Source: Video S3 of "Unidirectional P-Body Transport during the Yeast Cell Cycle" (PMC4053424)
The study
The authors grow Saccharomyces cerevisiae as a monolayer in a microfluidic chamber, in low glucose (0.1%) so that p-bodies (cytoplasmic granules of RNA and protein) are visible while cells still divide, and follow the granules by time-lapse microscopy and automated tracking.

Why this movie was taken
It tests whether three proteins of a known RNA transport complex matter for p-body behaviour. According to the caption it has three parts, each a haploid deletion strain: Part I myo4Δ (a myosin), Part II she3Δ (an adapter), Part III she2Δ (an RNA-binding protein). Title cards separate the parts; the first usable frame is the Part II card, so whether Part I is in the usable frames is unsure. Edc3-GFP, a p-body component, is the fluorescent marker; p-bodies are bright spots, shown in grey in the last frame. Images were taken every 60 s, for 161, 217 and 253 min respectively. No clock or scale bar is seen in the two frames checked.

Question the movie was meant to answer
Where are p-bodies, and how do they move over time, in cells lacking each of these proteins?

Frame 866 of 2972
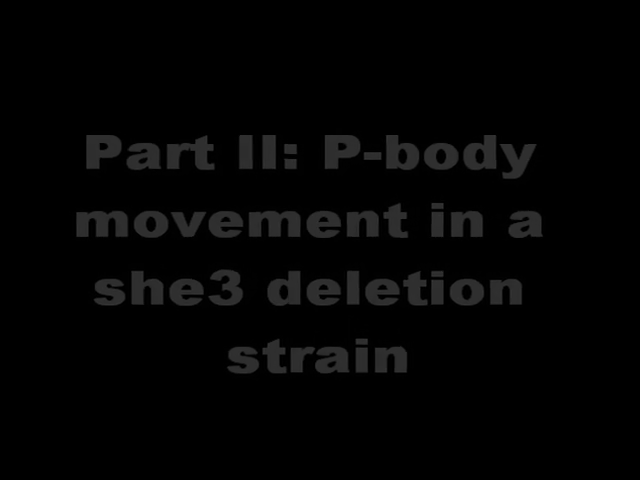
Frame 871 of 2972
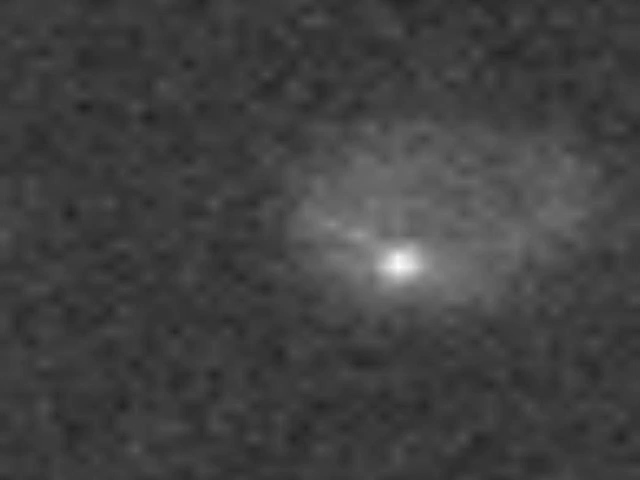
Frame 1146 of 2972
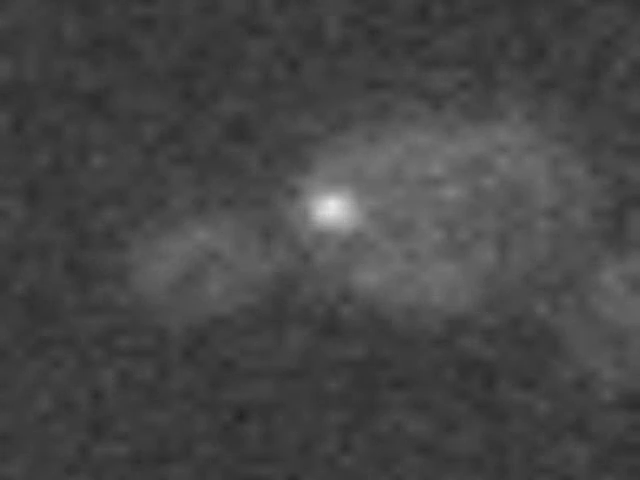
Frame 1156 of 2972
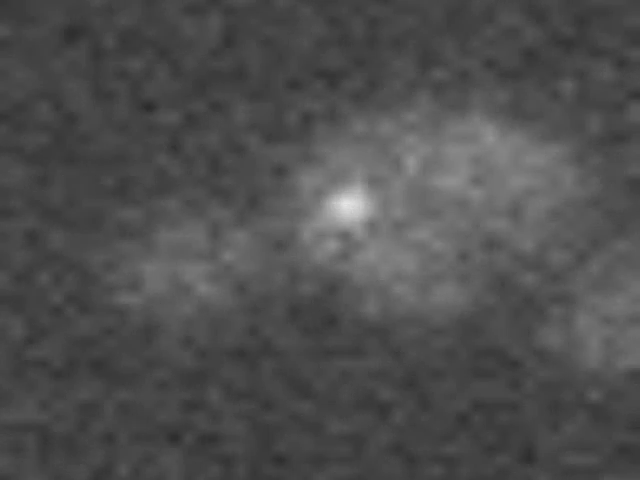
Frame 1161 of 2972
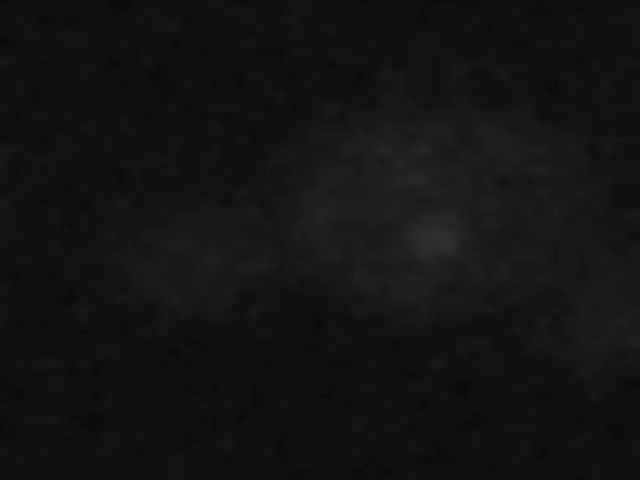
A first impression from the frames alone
A p-body dwells at the emerging bud site without She3, then leaves instead of entering. Seen: the granule sits at the pole where the bud appears (clear at 973 and 1035) before and during emergence. The notes count 15 of 22 sampled images there, for about 15% of the cell's area. It then goes back inside (1098). Known: type V myosin transport with She3 would carry cargo through the neck. Inference: arrival or holding at the bud site may be separable from entry. A polarity-site tether, polarized actin, ER or simple crowding could hold the granule, with She3 needed only to cross or be retained. One bud cannot exclude chance, because successive positions of a slow wanderer are correlated.

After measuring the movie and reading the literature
P-body near the bud: probably chance wandering
In one mutant yeast cell the RNA granule was often near the spot where a bud was growing, but it kept moving at its usual speed, did not do the same at the cell's next bud, and the paper contradicts itself about which mutant this cell is, so a real holding site is not shown.

In wild type a p-body lingers at the future bud site, then passes into the bud. The first reader proposed that a cell without She3 keeps the first step and loses the second. The decisive tests (bud-site marker, many cells, actin loss, a certain genotype) cannot be run on these files. Of those that can, slowing and repetition came out against holding.

The position is real in this one event. In frames 936-1051 the granule is in a zone of 15% of the mother's area at the neck in 14 of 24 images, against 17% of the rest of the track. But these are visits, not a dwell: runs last one to six images, with departures at 981-996 and 1046-1051. Bud signal already rises by about frame 905-915, so the window is early bud growth.

A held granule should move less. Its median step is 37.6 px in the window and about 38 px otherwise (p=0.58). The excess is marginal once the track's own correlation is respected: circular-shift p is 0.03-0.05. Simulated walkers reach the count in 0.8-5.2% of runs, 0.8-3.8% for the best matches. That counts against chance, but the window was chosen after the fact.

Clear enrichment appears in 2 of 5 deletion-strain emergences, the second in a myo4 cell (19 of 29). The same mother's next bud shows none, Part III has 0 of 29, and the other myo4 cell is only suggestive, and late. Combined p, by hand, is 0.12, or 0.04 with that later window. In the one wild-type diploid emergence examined, the granule stays about seven sampled images and enters.

The paper already describes hovering, and loss of the slowing in myo4 and she2 deletions (Fig. 5); my unchanged step agrees. It did not test she3 for hovering and gives no pole occupancy across mutants, so a weak bias is not excluded. Fig. 3B shows a granule beside the neck at 100 min.

The strain is also uncertain. The Part II cell, carded she3, is Fig. 3B, labelled she2; Part III, carded she2, is Fig. 3C, labelled she3. Caption and text conflict the same way. No She3-specific claim can rest on this movie.

My reading is chance: a wandering granule that favoured one side for about half an hour (about 68%, inference). A bias independent of the She machinery is possible (about 13-15%), its mechanism untested. Scoring pole occupancy in the authors' 10-second recordings against a matched walk would settle it.

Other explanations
(1) A bias toward the bud pole without the She machinery (polarity cap, actin/Myo2 or ER), with that machinery needed for slowing or entry. For: 2 of 5 emergences; Fisher p 0.04-0.12; the paper measured velocity and diffusion and plotted distance to bud for only one cell per mutant, so occupancy is not excluded. Against: no slowing, no repeat at the second bud, 0/29 in Part III. About 15%; mechanism untested. (2) Cell shape or organelle exclusion favouring the left half. For: a dim right-hand region persists in Part II mean images; whole-track occupancy of the zone is 22% for 15% area; 11/24 also at 1196. Against: occupancy in the window is about three times that outside it. About 12%; organelle identity untested. (3) Tracking error, drift or duplicated images: unlikely, under 5%. Separately, the uncertain strain label does not explain the dwell but undercuts any She3-specific claim.

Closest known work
Nearest: PMC4053424 (opened), the source: hovering at the bud site in wild type and loss of slowing in myo4/she2 deletions. Left as new: only whether position near the bud, as opposed to slowing, persists in mutants; not established here. PMC8438585 (opened): in she2 deletion a modest fraction of EAR1 mRNA particles still reaches the bud; the authors also consider passive diffusion. Differs: mRNA particles, entry rather than holding, Myo4/She3 not removed. PMC4347614 (opened): narrow-escape model of mother-to-bud diffusion; consistent with a diffusing particle visiting but rarely passing the neck; no p-body tracks seen in the passages read. PMC8627559 (abstract only): cortical ER and peroxisomes are inherited with bud emergence, a possible carrier; not about p-bodies.

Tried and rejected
Duplicate or spliced images: none among kept Part II frames. Drift: small next to the cell. Slowing: none. Second-bud repeat: two site estimates, no enrichment; that this bud belongs to the mother is inferred from position. Random-walk null: marginal, parameter-dependent, no setting matched the track exactly. Bud parentage in Part I agrees with the outlines of Fig. 3A. Positive control: the same occupancy measure detects enrichment in one myo4 cell; wild-type dwell then entry is seen by eye with coordinates but no null. Searches on Myo2 and P-bodies, p-body bud-site tracking and aggregate diffusion found no direct report of a She-independent p-body dwell.

